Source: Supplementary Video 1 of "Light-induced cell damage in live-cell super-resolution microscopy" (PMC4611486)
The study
The authors expose cultured cells to the laser light used for single-molecule localization microscopy, varying wavelength, intensity, dose, temperature and labelling, then follow the same cells for 20-24 h under standard culture conditions.

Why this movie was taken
It is one of three example movies of U2OS cells (human osteosarcoma line) used to set up a visual classification of cell condition. The supplement describes this one as non-irradiated cells, the comparison for two movies of cells irradiated at 514 nm for 240 s. However, a red rectangle appears at the start, and the shared legend says it shows the irradiated cells; the main text is also ambiguous, so whether the boxed cells received light is unsure. Single panel, greyscale, with no fluorescent marker visible (it looks like phase contrast). Recorded in an automated live-cell recorder; the methods give 0.2 images per min (one every 5 min), but the movie's exact frame interval is not stated and no clock is printed. Scale bar 50 µm.

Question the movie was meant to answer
How do the cells inside and outside the rectangle look and behave over the hours of recording?

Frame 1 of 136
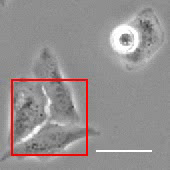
These are U2OS cells, an adherent human osteosarcoma line, living as single cells or loose clusters. Integrin adhesions and actin stress fibres normally hold such cells flat, actin-driven lamellipodia move them, and before division they loosen these adhesions and round up. The study asks how much laser light cells tolerate. In other work, intense visible light excites endogenous molecules such as flavins and porphyrins, producing reactive oxygen species that can arrest division or kill cells, so spreading, motility, division and membrane integrity serve as the health readout. This movie is described as the non-irradiated comparison, but the box leaves it unsure whether the boxed cells received light.

At the start, the cluster of about three cells in and around the box looks healthy: each cell is flat and firmly spread, with granular cytoplasm, probably organelles and vesicles, and tapered extensions reaching onto free substrate. The cells abut along bright seams, where phase contrast marks steep edges or narrow gaps between neighbours. I see no blebbing or shrinkage.

Outside the box, a strongly rounded cell lies against a flat, well-spread patch. Two separate bodies share that patch's thin margin, so it is probably two cells with no visible border. The rounded cell's thickness gives it an intense halo. It could be in mitosis, poorly attached or dying; one frame cannot decide, but re-spreading, division or fragmentation would.

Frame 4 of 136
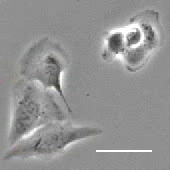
The rounded cell was in mitosis, which settles the question left open at the start. It elongates and blebs at its outer pole, then becomes two similar rounded bodies whose halos weaken as they begin to flatten. The blebs are gone one frame later, and fragmentation doesn't follow, which argues against apoptosis. In other animal cells, RhoA activates an actomyosin ring that pinches the equator, while blebs at the poles release cortical pressure. The daughters then probably rebuild integrin adhesions. Final abscission can't be resolved here.

In the cluster, the upper cell polarizes and migrates away from its neighbours. It spreads a broad, thin lamella at its front, probably driven by Arp2/3-dependent actin assembly, while its body narrows and its rear draws out into a thin tail still stuck to the substrate. A thin sheet, probably a lamella of the left-hand cell, fills the vacated space. The boxed cells remain spread and motile, with no early sign of damage, whether or not they were irradiated.

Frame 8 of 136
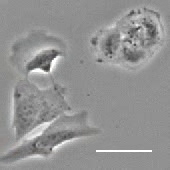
The daughter cells complete their return to the flat interphase shape. Their bright halos fade within about two frames, then granular cytoplasm and thin, dark-flecked edges, probably ruffles, spread outward. This fits release of mitotic cortical tension and renewed integrin adhesion, and supports a successful division. Four bodies now share the group, the two daughters and two flat neighbours, but the borders between them are hard to trace.

In the cluster, the migrating cell gathers its body into a compact band behind a broad lamella that keeps advancing. Its rear edge bows inward between anchored corners, as expected when myosin pulls against remaining adhesions, and the tail thins but still holds. A smooth pocket opens behind it, probably bare substrate exposed as the two cells part, although a thin rear protrusion is possible. The left-hand cell's granules now fill the sheet beside it, supporting that it was this cell's lamella. The lower cell narrows to a spindle while pushing a new lamella toward free space. All the cluster cells remain motile, without blebbing.

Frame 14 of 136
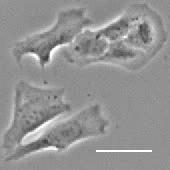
The migrating cell breaks away from its cluster and then turns when it meets the post-division group. Its old tail lets go and shortens within about two frames. The pocket merges with open substrate, which supports separation rather than a rear protrusion. The cell then pushes its lamella sideways until it touches a lamella reaching out from the group. Within a few frames a seam marks the contact, and the cell builds a new protrusion beside it, directed past the group. This resembles contact inhibition of locomotion, in which other cells locally suppress Rac-driven protrusion and protrude elsewhere, though one encounter can't prove it. Its compact body flattens into the lamella, while a new thin fibre trails from its rear, probably held by a residual adhesion.

The post-division group stays well spread, with a broad outer lamella and clearer bright seams between its cells. The gap between the left-hand and lower cells widens as the lower cell flattens and broadens its front. No cell blebs or shrinks.

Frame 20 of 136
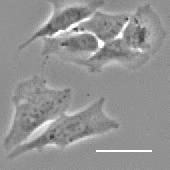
The migrating cell slides past the post-division group. Its new lamella extends beyond the field edge, its body follows as a spindle, and its broad rear collapses into a single tail. The trailing fibre comes free of the body by frame 17 but stays on the substrate as a beaded strand, the expected fate of a retraction fibre whose adhesions outlast the membrane link. Its beads might be migrasomes, though phase contrast can't identify them.

Within the group, seams broaden into bright clefts as the leftmost cell elongates and extends a thin sheet toward the vacated space. Its neighbours probably loosen their contacts under tension, but stay joined.

The left-hand and lower cells now re-establish contact: their edges meet by frame 17 and enclose the gap as a shrinking pocket. The left-hand cell also ruffles and spreads toward the abandoned fibre, while the lower cell's front becomes concave between two tips, suggesting stalled protrusion between adhesions. These former cluster cells remain motile, without blebbing.

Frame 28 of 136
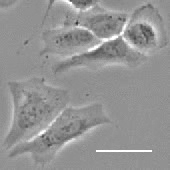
The migrating cell pulls away from the post-division group and almost leaves the field. A pocket opens along their seam by frame 21 and widens, while the cell's tail thins to a fibre and a dark piece stays on the substrate, probably membrane torn off at a residual adhesion. By frame 28 a thin, speckled sheet covers part of the opened space, probably a lamella from the group's upper cell.

Within the group, the lower cell pushes a tapered process along its left neighbour, lengthening their seam. The right-hand cell gathers its body into a rounder, haloed mass inside its still-spread lamella. This could be early mitotic rounding or simple contraction; full rounding or re-flattening would tell.

In the former cluster, the pocket closes progressively into a narrow seam, consistent with membranes zippering together. The lower cell's concave front retracts slightly as a new lamella grows from its opposite flank, suggesting that its polarity is shifting. No blebbing appears.

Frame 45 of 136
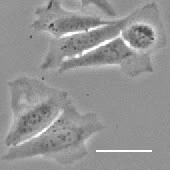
The post-division group swaps neighbours. The left cell, probably a sister of the upper cell from the first division, drives a wedge between the upper and lower cells. It separates them by about frame 34 and reaches the right-hand cell, while the upper cell's contact there thins to a narrow process. Their bodies then lie parallel, probably as crawling and junctional tension remodel weak contacts. The lower cell's thin tail reaches the edge of the former cluster's left-hand cell by about frame 35 and holds there until frame 42. It snaps back within one frame, probably as an adhesion gives way, while a lamella expands at the cell's opposite end, consistent with a polarity shift.

The right-hand cell stays compact and haloed but keeps its lamella. Such prolonged partial rounding makes mitosis less likely than contraction, without excluding it.

In the former cluster, the seam reopens into a pocket from frame 29, is widest around frame 37, then narrows by frame 39, so the earlier closure was reversible. The left-hand cell gathers its body beside it behind a broad lamella; the lower cell flattens and, after a brief ruffle, spreads a new sheet from its outer flank. No sustained blebbing or death appears.

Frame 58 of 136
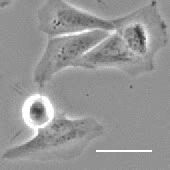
The left-hand cell of the former cluster rounds up, most likely to enter mitosis. It is still flat at frame 57, its granules spread across a thin body; one frame later it has pulled into a small, strongly haloed sphere, so the whole collapse fits within one frame interval. Fine straight lines on the vacated substrate look like retraction fibres, which in other cells anchor the mitotic cell and guide spindle orientation. Adhesion disassembly and RhoA-driven cortical tension probably power this collapse. Detachment or early death remains possible, but the smooth outline without blebs favours mitosis; division would decide.

Shortly before, the post-division group's left cell extended a thin process that touched this cell by frame 49 and broadened into a contact. Rounding breaks that contact and leaves the lower cell's edge facing open substrate.

The group's right-hand cell changes from round to D-shaped, and its halo shrinks to one side, without dividing, supporting contraction over mitosis. Its lower neighbour withdraws its tapered end, shortening their group's inner seam.

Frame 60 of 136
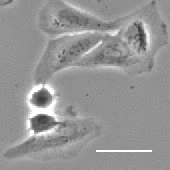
The rounded cell divides, which confirms mitosis and rules out early death. It is still a single, tightly rounded sphere at frame 59; by frame 60 two similar-sized bodies lie end to end, so anaphase and furrowing fall within about one frame interval. An equatorial actomyosin ring probably did the pinching, but the halo hides the bridge between the daughters, so abscission can't be judged. Both daughters still carry intense halos. The upper one is nearly round, while the lower one is already angular and sends a thin, dark process along its neighbour, probably the start of re-adhesion. Flat to divided takes three frames, or 15 min at 5 min per frame. That would be quick: in RPE1 cells, nuclear envelope breakdown to chromosome segregation alone takes about 20 min (PMC10620154), so the true interval may be longer.

The lower cell's granules shift into a band away from the daughter, perhaps pushed aside by it. In the post-division group, the inner end of the left and lower cells' seam closes, suggesting that they regain contact there. This former cluster cell therefore divides at least through furrowing.

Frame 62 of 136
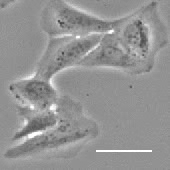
The two daughters re-spread and stay paired, as expected after a successful mitosis. Most of the change comes within one frame: by frame 61 both have lost their round shape and most of their halo, and the upper one puts out ruffling, dark-tipped corners, probably as cortical tension falls and Rac-driven protrusion and integrin adhesion resume. As the halo clears, a short dark strand appears between them, probably the intercellular bridge. By frame 62 only a dark spot is evident there, perhaps the midbody, and the gaps on either side have shrunk to bright pockets as the daughters' edges meet. Abscission remains undecided.

The upper daughter regains contact with the post-division group's left cell, restoring the link broken by rounding. Beside the daughters, a ruffled edge smooths into a broad lamella of uncertain ownership.

In the group, the upper and left cells' cleft narrows to a broken line, suggesting closer apposition. The left–lower seam again reaches it, so its earlier closure was not lasting.

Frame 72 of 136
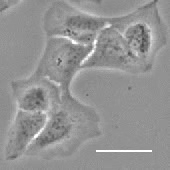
The daughters finish re-spreading and rebuild a continuous border with each other and with the lower cell. The pocket where the three meet first widens around frames 64–65, then shuts to a seam by about frame 67, probably as lamellae advance and membranes zip together. The presumed midbody spot stays visible at first but becomes hard to distinguish as the daughters' seam sharpens, so abscission remains undecided. The lower daughter broadens into a granular wedge, while the lower cell changes from an elongated band to a flatter body with a discernible nucleus. After a brief ruffle, its lamella joins the neighbouring edges. By frame 72 the group's left cell seems to slip a process past the upper daughter to reach it.

In the post-division group, the left cell withdraws its wedge and broadens, and the upper and lower cells meet again. This reverses the earlier neighbour exchange and suggests weak, remodelable contacts. The right-hand cell's body compacts again within its spread lamella, fitting recurrent contraction. No cell shows sustained blebbing.

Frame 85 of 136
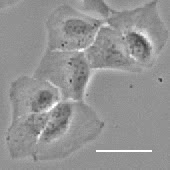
The daughters and their neighbours flatten further and tighten into one connected sheet. Both daughters ruffle at their outer edges around frame 76, then broaden into thin lamellae, as expected when Rac-driven actin assembly and new adhesions extend cells onto free substrate. The lower daughter thereby loses its narrow, tapered tip.

The post-division group's left cell shifts its granular body along its free edge toward the former cluster. By frame 76 a short, bright border marks where it meets the lower cell, supporting the earlier impression that its process got past the upper daughter. The lower cell packs its body against the daughters while spreading a clear lamella on its free side, keeping its outward polarity.

In the group, the upper–left border bends and breaks, then straightens into a continuous seam by frames 83–85, while the left–lower cleft narrows to a faint line. The right-hand cell stays compact, haloed and undivided, again favouring contraction. A spindle-shaped cell enters beside the group and touches its edge; it might be the returning migrant, but its identity is unknown. No cell blebs or fragments.

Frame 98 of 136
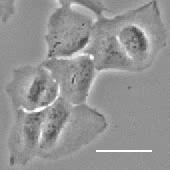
The group's upper cell polarizes, moving its body to one side while keeping a broad thin sheet on the other. Its granular body sits centrally until about frame 91, condenses at the inner margin by frame 94, then flattens into a dark crescent along its neighbours. Actomyosin contraction and nuclear repositioning probably drive this; the brightening seam fits a steeper edge there. It contacts the entering spindle-shaped cell only around an open pocket.

The upper daughter advances its ruffling lamella along the left cell, taking over most of the free margin that cell had facing the upper cell. Its border with the lower daughter fades around frames 91–93, then sharpens into a bright arc, suggesting remodelling rather than lasting separation. The lower daughter's granules align in a narrow band beside the lower cell while it extends a dark-tipped process outward.

The right-hand cell squeezes its body into a narrow wedge with an intense one-sided halo around frame 90, then relaxes to a smoother oval with a weaker halo, still undivided. This brief cycle again fits contraction. No cell shows sustained blebbing or fragmentation.

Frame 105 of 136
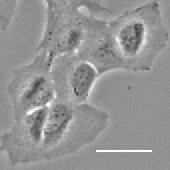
The group's upper cell reverses its polarity and spreads toward the upper daughter. Its crescent-shaped body leaves the inner margin within about two frames, so that compaction was transient, and the steep bright seam gives way to thin, broken borders as a ruffling edge advances. Dark granules follow into the extension, probably carried by cytoplasmic flow or microtubule transport. By frame 105 the upper cell and upper daughter form a nearly continuous free margin, apparently cutting the left cell off from open substrate on that side. The pocket beside the spindle-shaped cell shrinks to a small oval, consistent with closing lamellae.

The left cell's body gathers into a granular oval but keeps its thin sheet, favouring contraction over mitotic rounding. Its border with the upper daughter fades around frames 100–101, then returns, again suggesting remodelling.

The lower daughter broadens its outer lamella while its body narrows to a wedge; its thin sheet now meets the lower cell's without a clear boundary. The right-hand cell compacts and regains its halo, still undivided. No cell shows sustained blebbing.

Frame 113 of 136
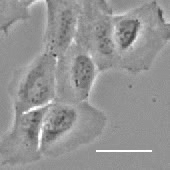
The cells rearrange into a taller, more elongated sheet while keeping their contacts. The upper cell first spreads its body flat, around frame 108, then draws it into a narrow band by frames 112–113, consistent with actomyosin alignment along its long axis. The pocket beside the spindle-shaped cell does not close as expected: it opens into a broad bay by frame 109. A granular sheet then covers part of it, probably lamellae of the group's upper and lower cells, while the end nearest the right-hand cell stays open. The left cell slides a wedge back between those two cells.

The upper daughter loses its dark lateral ridge abruptly after frame 110 and flattens, while its border with the left cell straightens, suggesting tension along that contact. The cleft between the lower daughter and lower cell lengthens toward the free margin, where a notch now separates their sheets.

A cell from outside spreads in toward the upper cell. The right-hand cell ruffles but stays compact and undivided. I see no sustained blebbing or death.

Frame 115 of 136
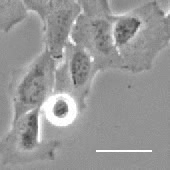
The lower cell of the former cluster rounds up, most likely to enter mitosis. It was still flat behind its clear lamella at frame 113. One frame later the lamella is gone and the body is compact and angular, perhaps because it is still held at a few adhesions; by frame 115 it is a smooth, strongly haloed sphere. Adhesion loss and rising cortical tension probably drive this, as in the earlier rounding that ended in division. The smooth outline without blebs favours mitosis, but detachment or early death remains possible until it divides.

The neighbours respond quickly. The lower daughter's edge stands exposed as a steep, bright border, and its ruffling tip pushes into the vacated space, while the left cell's thin sheet persists beside the sphere. Loss of contact probably frees protrusion there.

In the post-division group, the upper cell's seams with the lower and left cells open into bright clefts while its body flattens, so these contacts are loosening again. The right-hand cell stays compact and undivided.

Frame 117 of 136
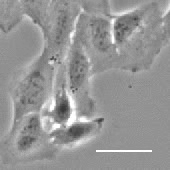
The rounded cell divides, confirming mitosis and ruling out detachment or early death. It is one sphere at frame 115 and two bodies at frame 116: the one nearer its neighbours is smooth, while the outer one is lobed, probably by blebs that release cortical pressure. The lobes are gone one frame later, which fits cytokinesis rather than apoptosis. By frame 117 both new daughters elongate and re-spread. The inner one sends fine processes between the left cell and the upper daughter and a side arm toward the lower daughter; the outer one lies crosswise and ruffles at its free tip. A small dark spot between them may be the bridge, so abscission stays undecided. Rounding, division and re-spreading again take only a few frames, favouring an interval longer than 5 min.

The lower daughter's straight, exposed edge bows around a shrinking pocket as contact returns. The left cell's thin sheet extends beside the new pair. The upper cell narrows again, and the ridge at its tip breaks into dark granules. The right-hand cell loses some halo, suggesting relaxation.

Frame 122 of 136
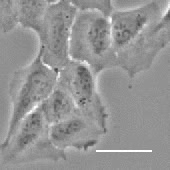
The two new daughters return to flat interphase shape and settle as neighbours, completing the third division seen here. The outer daughter flattens first, becoming granular by frame 119 and ruffling along its free margin. The inner one, hemmed in by other cells, pulls its body crosswise at frame 118 and loses its halo only by frame 120, as falling cortical tension and new adhesions probably let it spread. Their gap narrows to a seam that dims by frame 122, but no bridge is distinguishable, so abscission stays undecided.

The group's left cell withdraws its wedge by frame 118 and shifts its body toward the daughters, while its outer sheet ruffles. The upper and lower cells meet again behind it, another reversal that supports weak, remodelable contacts. A bright border sharpens between the upper cell and upper daughter, and the upper daughter stretches a tail along the lower daughter's outer side, opening a cleft between them. The right-hand cell flattens slightly, undivided. No cell blebs or fragments.

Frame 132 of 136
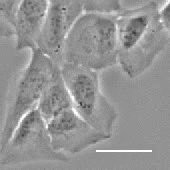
The cells pack more closely while those at the edge of the sheet keep spreading outward. The newest outer daughter turns its ruffled margin into a broad, smoother lamella and draws its granular body inward against its sister. A small V-shaped pocket opens beside the lower daughter from about frame 129, probably as local contraction pulls on young contacts. The left cell also spreads outward, and its seam with the inner daughter brightens and lengthens steadily, suggesting a steeper edge or a gap under tension.

The upper cell's granule-rich tip stays wedged against its neighbours until frame 130, then withdraws. The upper daughter extends beside it, while an outside cell advances into the bay and largely cuts the upper cell off from that free edge.

The group's lower cell flattens and spreads over more substrate. Its bright border with the left cell breaks up from frame 127, consistent with thinner, more closely apposed edges, although a steep edge returns briefly at frame 131. The right-hand cell compacts again without dividing, supporting recurrent contraction. No cell shows sustained blebbing or death.

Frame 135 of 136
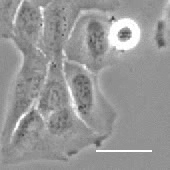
The post-division group's right-hand cell finally rounds up, most likely to enter mitosis. At frame 133 it still holds its broad lamella, though its cleft with the lower cell has widened. One frame later the lamella is gone and the body is thick but angular; by frame 135 it is a smooth sphere with an intense halo. Complete loss of spreading sets this apart from its earlier partial rounding, so contraction still fits those episodes. The outline lacks blebs, but detachment or early death stays possible until it divides. Small dark remnants beside it may mark residual adhesions.

The lower cell draws its body into a narrow oval while its thin sheet reaches toward the sphere, probably as lost contact frees protrusion. The upper cell's granule-rich tip advances again, reversing its withdrawal, and a bright seam sharpens between the upper and inner daughters. The border between the lower and outer daughters fades, suggesting closer apposition or overlap, while the outer margin ruffles again.

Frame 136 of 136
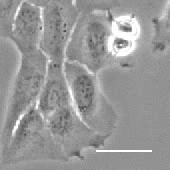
The rounded cell divides, confirming mitosis and ruling out detachment or early death. The sphere becomes two similar-sized, strongly haloed bodies pressed end to end within one frame, so anaphase and furrowing probably fall in that gap. Their outlines lack blebs, but the halo hides any bridge and the movie ends before re-spreading, so abscission stays undecided.

The lower cell flattens, its granules dispersing from the compact oval, and a dark ridge beyond the daughters is probably its lamella ruffling into the vacated space. The seam between the upper daughter and its neighbours becomes continuous, while a faint border between the lower and outer daughters returns, so its fading was transient.

This is the fourth division seen, and two of the original cluster's cells divided. With spreading and motility maintained and no death seen, these cells look healthy to the end. Because the box's meaning is unsure, this can't show whether they tolerated light or never received it.

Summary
These U2OS cells alternate between crawling on integrin adhesions with actin-driven lamellae and rounding up to divide. The frame interval is unstated; 136 frames would span about 11 h at 5 min, or 23 h at 10 min, and only the longer span matches the study's 20–24 h follow-up. In frames 1–4 a rounded cell outside the box divided, and its daughters had flattened beside two neighbours by frame 8. The upper cell of the boxed cluster broke away by frame 14, turned on meeting this post-division group, and had almost left the field by frame 28. The cluster's left-hand cell was flat at frame 57 and divided at frame 60; its lower cell was flat at frame 113 and divided at frame 116. Both pairs of daughters re-spread. The group's right-hand cell divided at frame 136, as the movie ended. Cortical tension and adhesion loss probably drive rounding, and renewed adhesion drives re-spreading. Between divisions the two clusters linked into one sheet, partly through arriving cells, while contacts repeatedly opened, closed and changed partners.

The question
The movie answers this partly. Cells inside and outside the rectangle look equally healthy. They spread and move, and two divisions occur in each set: outside at frames 1–4 and 134–136, among the cluster's cells at frames 58–60 and 114–116. Blebs appear only briefly, during division, and I see no death. In the two companion movies of irradiated cells, the boxed cells round up or freeze within about ten frames while cells outside keep moving. The boxed cells here do neither, which argues against a comparably damaging dose and fits the description as non-irradiated. Three limits remain. The upper cluster cell leaves the field, so its fate is unknown. The box is shown only in the first frame, so cells must be followed by eye as they mingle. Because the box's meaning is unsure, a milder, tolerated dose cannot be excluded.

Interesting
1. Mitosis takes similar time in both sets. The left-hand, lower and right-hand cells each go from flat to divided in three frames (57–60, 113–116, 133–136), and so does a cell outside the box in a companion movie. This suggests no marked mitotic delay in the boxed cells, and the speed favours an interval longer than 5 min. Confidence is moderate: there are few cells, the sampling is coarse, and in PC3 cells mitotic timing was a less sensitive sign of light damage than motility (PMC8718804). Test: recover the acquisition times, then measure mitosis with H2B-GFP and motility in many cells.

2. Contacts are reversible. Cells swap neighbours and swap back (frames 34–72, 113–122), which could mean weak adhesion suited to individual migration. The rearrangement is clear, but its cause is a guess. Test: image tagged N-cadherin and myosin, then deplete or inhibit each.

3. The right-hand cell repeatedly compacts while keeping its lamella (frames 28–132), long before it divides. This could be pulsed contractility, or a slow, stressed cell cycle. Confidence is high for the shape and low for the cause. Test: combine FUCCI with a RhoA biosensor, and inhibit ROCK.

